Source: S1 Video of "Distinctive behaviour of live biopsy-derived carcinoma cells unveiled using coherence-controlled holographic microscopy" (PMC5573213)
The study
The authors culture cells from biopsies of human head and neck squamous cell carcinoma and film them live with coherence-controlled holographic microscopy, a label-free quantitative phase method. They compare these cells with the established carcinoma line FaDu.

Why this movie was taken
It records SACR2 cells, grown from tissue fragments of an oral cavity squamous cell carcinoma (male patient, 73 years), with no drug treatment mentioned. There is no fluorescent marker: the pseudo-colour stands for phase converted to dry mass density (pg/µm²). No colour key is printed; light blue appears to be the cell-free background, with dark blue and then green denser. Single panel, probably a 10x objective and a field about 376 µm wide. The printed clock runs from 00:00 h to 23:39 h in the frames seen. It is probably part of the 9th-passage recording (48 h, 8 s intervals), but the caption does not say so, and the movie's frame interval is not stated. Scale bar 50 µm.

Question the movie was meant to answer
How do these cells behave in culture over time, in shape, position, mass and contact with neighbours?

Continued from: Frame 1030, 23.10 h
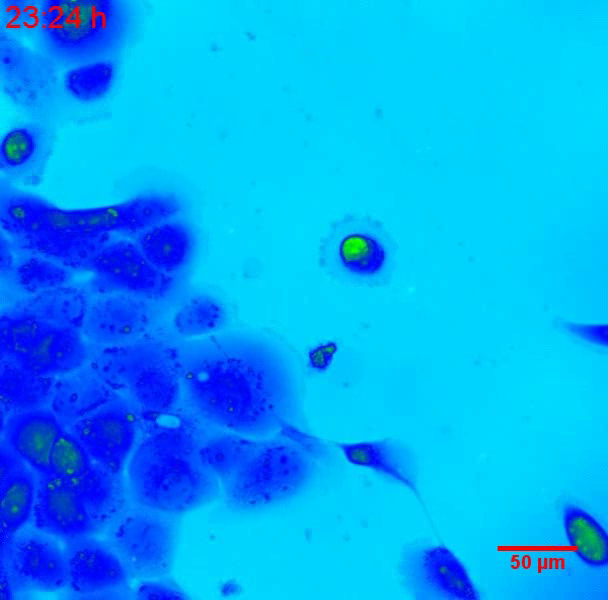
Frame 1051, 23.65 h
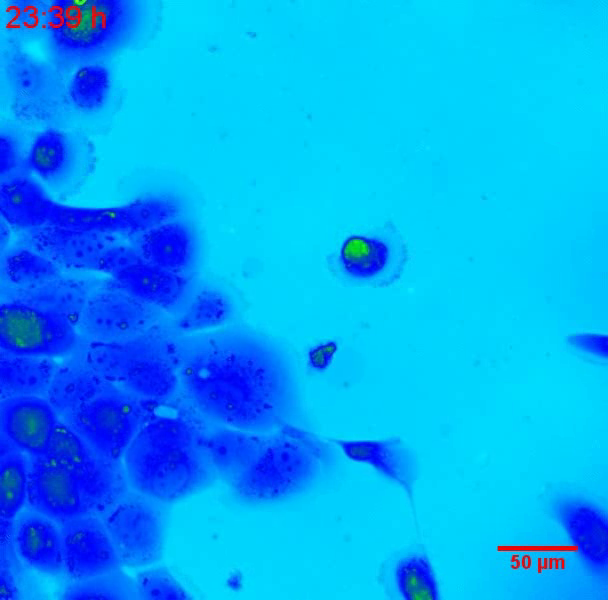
The apparent leader still does not pull its follower. The front carcinoma cell moves sideways about 20 µm in 15 min (1.3 µm/min), swinging on a thread that stays roughly 40 µm long, while the joined cell and the sheet's corner cell hardly move. The thread may limit the front cell's path, but it transmits too little force to dislodge the follower from its adhesions. It is probably residual membrane rather than a load-bearing cadherin junction.

Above the sheet, a compact cell crawls about 20 µm toward open space behind a ruffled lamella, thinning as it goes. Inside the sheet, a flat cell contracts into a dense oval, mostly between 23:29 and 23:36. This could be mitotic entry, though it remains granular and shows no furrow. A denser neighbour thins meanwhile.

The solitary cell redirects its lamella without travelling, and the dense sphere on it, probably its sister, is still unspread more than 2.5 h after the two formed. By this last frame, leader-like shapes and coherent sheet movement have both been seen, but leader-driven traction has not.

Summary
These oral carcinoma cells grip the substrate, push out thin lamellae and crawl, making contacts that range from brief touches to a cohesive sheet. The printed clock shows three separate windows. From 00:00 to 02:45, solitary cells crawled at about 1–4 µm/min on curving paths, while the cohesive group shifted in one direction at roughly 0.3–0.8 µm/min; a loose cluster formed and dispersed within about half an hour. Cells divided at 00:46, 01:24 and 02:36. From 06:13 to about 09:00, a flat sheet advanced at roughly 0.6–0.9 µm/min while cells at its front separated, regrouped and outran it. Cells kept dividing at the front and inside the sheet, rounding into dense bodies and then usually thinning as they respread. From 20:53 to 23:39, a front cell with a broad lamella stayed linked to a follower without pulling it along. The sheet instead streamed up to join a neighbouring cluster by about 23:00. Adhesion and traction probably set this balance, but neither was measured.

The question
The movie answers this partly. Shape, position and contact are clear: cells alternate between compact, spread and mitotically round forms, crawl alone or in a sheet, and either pair or turn away after meeting (01:26–02:19, 08:03–08:11, 22:47–23:00). Mass is weakly answered: rounding and respreading redistribute density (02:02–02:41, 08:15–08:58), but growth cannot be judged without total mass per cell and a steady background. Of the authors' claims, wandering single cells against a directional sheet is supported (00:00–01:47), though several single cells hold a heading for tens of minutes. Speeding up on leaving the front is shown in one cell, from about 1 µm/min beside its neighbours to about 4 µm/min in free space (06:13–07:17); other runners were simply faster than the sheet. Coherent sheet movement is shown (22:09–23:00), but production of leaders and traction by them are not. In the authors' FaDu movie the colony stays mostly together in the frames sampled. Gaps in the clock prevent lineage tracking across sections.

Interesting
1. Daughters respread at very different times. The pair born at 00:46 was spreading within about 10 min and two born by 08:29 had flattened by 08:58, but four born at the front by 07:29 were still round about 1.5 h later. Even within one pair, born about 06:47, one spread by 07:00 and the other nearly 40 min later. The difference is clear; weak integrin adhesion, stress or incomplete abscission are guesses. In a breast epithelial line, oncogenic Ras speeds respreading (PMC7614879), so signalling could also differ. Staining for paxillin and midbodies, with live actin imaging, would separate these.

2. Newborn daughters can ride on other cells. The pair born at 01:24 was carried about 50 µm on a neighbour and slid off by 02:36, still unspread. A sphere that formed when a solitary cell pinched in two at about 20:58 still sat on its probable sister at 23:39. Being perched may delay spreading, which is a guess. Other dense bodies, such as the one in a low-density space around 07:17, have no known origin and could be dying cells or cell-in-cell structures. Confocal sections with membrane, caspase and lysosome markers would test this.

3. A front cell and its follower stay joined by a long thread, yet the follower does not come along (22:47–23:39). It may be a retraction fibre, membrane tube or late division bridge. I am fairly sure it moves the follower little, but unsure of its identity. Laser cutting with traction force microscopy, plus E-cadherin and tubulin staining, would show its load and origin.

